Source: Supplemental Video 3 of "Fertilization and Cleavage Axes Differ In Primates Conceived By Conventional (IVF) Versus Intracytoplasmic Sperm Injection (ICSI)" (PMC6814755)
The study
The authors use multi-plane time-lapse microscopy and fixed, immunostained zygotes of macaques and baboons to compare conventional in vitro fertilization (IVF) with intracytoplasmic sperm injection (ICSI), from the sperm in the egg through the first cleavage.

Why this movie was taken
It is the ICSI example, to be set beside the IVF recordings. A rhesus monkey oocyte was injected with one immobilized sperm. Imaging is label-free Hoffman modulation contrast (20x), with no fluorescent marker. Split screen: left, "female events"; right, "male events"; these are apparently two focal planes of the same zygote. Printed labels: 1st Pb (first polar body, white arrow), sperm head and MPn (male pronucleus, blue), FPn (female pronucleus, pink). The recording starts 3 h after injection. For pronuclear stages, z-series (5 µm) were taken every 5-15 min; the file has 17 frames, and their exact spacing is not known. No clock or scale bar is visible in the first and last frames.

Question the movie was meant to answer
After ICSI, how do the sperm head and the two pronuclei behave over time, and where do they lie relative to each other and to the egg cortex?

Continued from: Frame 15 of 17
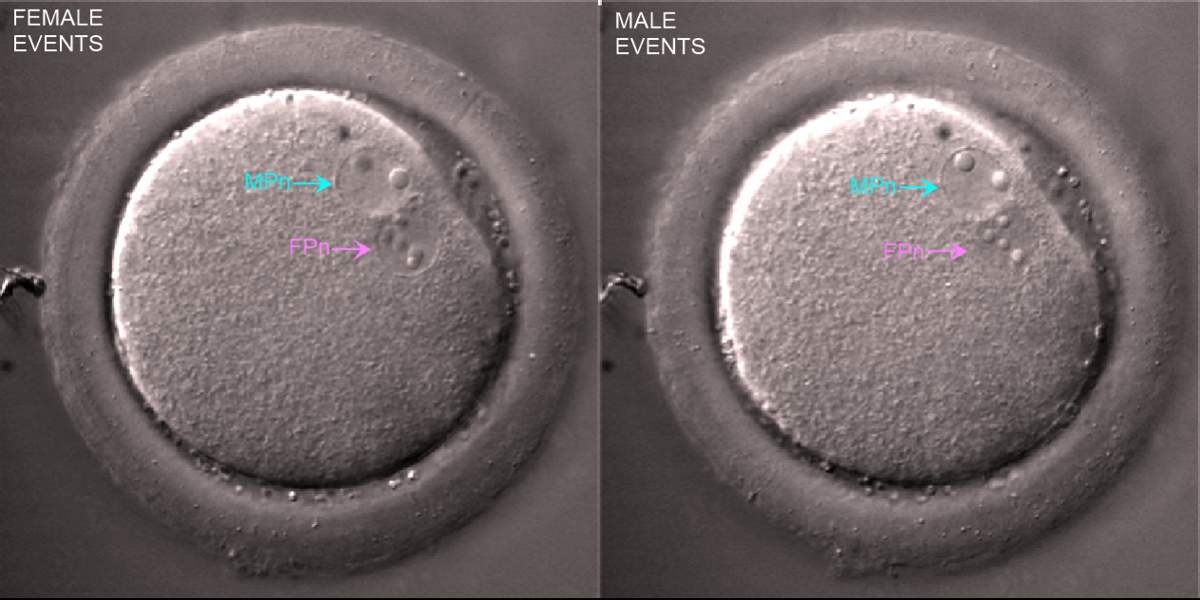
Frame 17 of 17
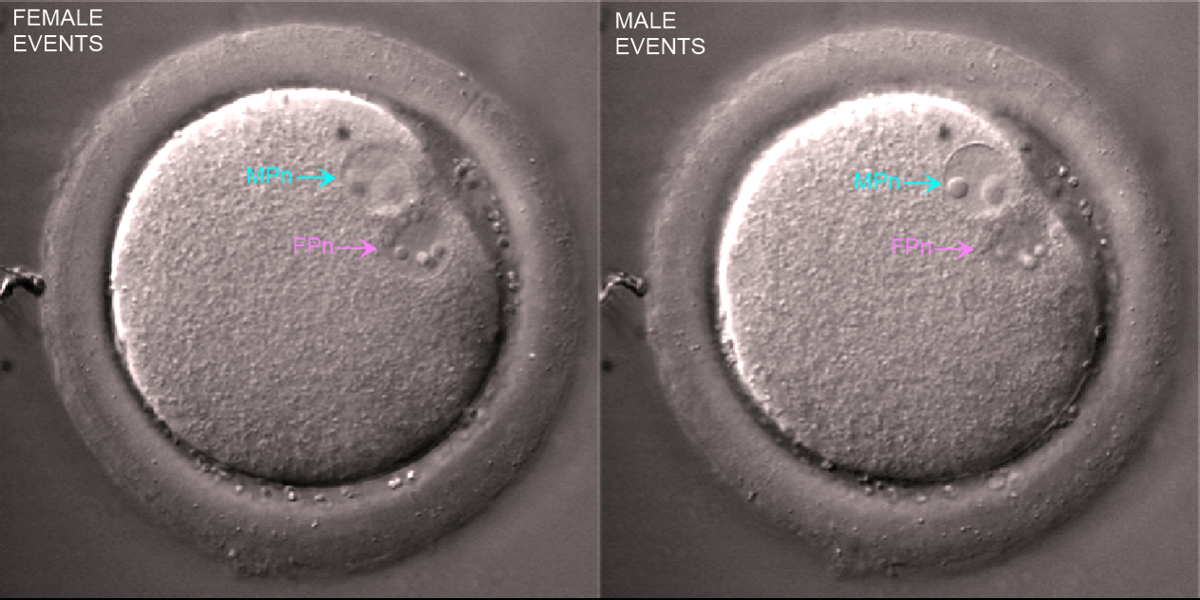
The zygote ends the recording with both pronuclei intact, pressed together and still lodged beneath the nearby cortex; neither centring nor envelope breakdown has occurred. The pair creeps outward by only about 2 to 4% of the egg's diameter, so the earlier outward movement has largely stalled, and the flattened egg surface persists beside it. The two pronuclei now lie side by side along that surface, each within about 4% of the egg's diameter of it, so the line joining them is almost tangential to the cortex. Crowding against the cortex, or continued pulling toward it, could hold the pair there.

Inside the male pronucleus, the two probable nucleolus precursors shift toward the female side, mostly in the last step, while the pronucleus itself barely moves. They may be starting to polarize, perhaps through microtubule forces transmitted across the envelope, but rotation of the pronucleus would look similar. The female's larger precursors now lie mainly away from the contact, so there is no matching alignment.

In this ICSI zygote, then, the female made most of the visible approach to the sperm nucleus, and they met off-centre. This study's IVF recordings also show the pair beside the cortex, so injection need not explain that eccentricity. The tangential arrangement differs from the radial one in an IVF recording, but one zygote of each can't assign that to ICSI.

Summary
Sperm-triggered calcium signals normally release the egg from meiosis II; each chromatin set then builds a pronucleus, and microtubules help unite them. Recording began 3 h after injection, and the authors place second polar body extrusion by 5 h; other times are frame numbers only. At first (frames 1-4) the compact sperm head travelled through the peripheral ooplasm, gliding along the cortex in the authors' description. By frame 6 a second polar body showed that meiosis II was complete. By frame 7 the egg surface had flattened away from the zona between the first polar body and the sperm's region. The pronuclei were labelled by frame 9, faint and about half an egg diameter apart, the female beneath the second polar body. The male grew an outline by frame 10; the female then crossed the ooplasm and lay against it by frame 13. The pair moved outward to the already flattened surface and ended intact and subcortical at frame 17, with no mitosis or cleavage.

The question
The movie answers this largely. The pronuclei form apart (frame 9), the female makes most of the visible journey (frames 10-13), and they meet off-centre on the sperm's side. The male barely moves in projection, though its plane shifts toward mid-egg, so some of its movement in depth may be hidden. The pair then travels about a tenth of the egg's diameter to the cortex and turns from oblique to nearly tangential, both pronuclei lying along the surface (frames 13-17).

Set beside this study's IVF recordings, the peripheral male pronucleus, the travelling female and the cortical pair are shared, so ICSI need not cause the eccentricity. One IVF recording ends with the pair arranged radially, unlike this one, but single zygotes can't show whether ICSI changes the orientation.

The sperm head's behaviour is less certain. It moved without steady direction (frames 1-7), but refocusing hides its depth and when it decondensed. Microtubules are unseen and the ooplasm's texture changes too much between frames to reveal flow, so the mechanism remains inferred.

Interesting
1. The cortex flattens before either pronucleus is visible (frame 7), and the joined pronuclei later settle against that same surface (frames 15-17). The flat region may mark a cortex with altered actomyosin tension that attracts them, or the match may be chance. The order is clear, the link unsure. Imaging live actin and microtubules from before polar body extrusion, then locally cutting or depolymerizing each, would test this.

2. The second polar body emerges roughly 50° around the egg, in projection, from the first (frame 6). The spindle, or the first polar body, may have moved after meiosis I, perhaps during handling for ICSI; human oocytes also often have a spindle at an angle from the first polar body (PMC11645447). The separation is clear, its origin unknown. Spindle imaging from before injection through extrusion would show which moved.

3. The male pronucleus holds two large round bodies from frame 10 to the end, while the female holds several smaller ones. In mouse zygotes many small nucleolus precursors fuse into one (PMC6101414), but no fusion is seen here, and the male also carries two in an IVF recording. The parental chromatin may seed different numbers. Confidence is moderate, since bodies may lie out of focus. Full z-stacks with nucleolar and DNA markers, in many ICSI and IVF zygotes, would test it.

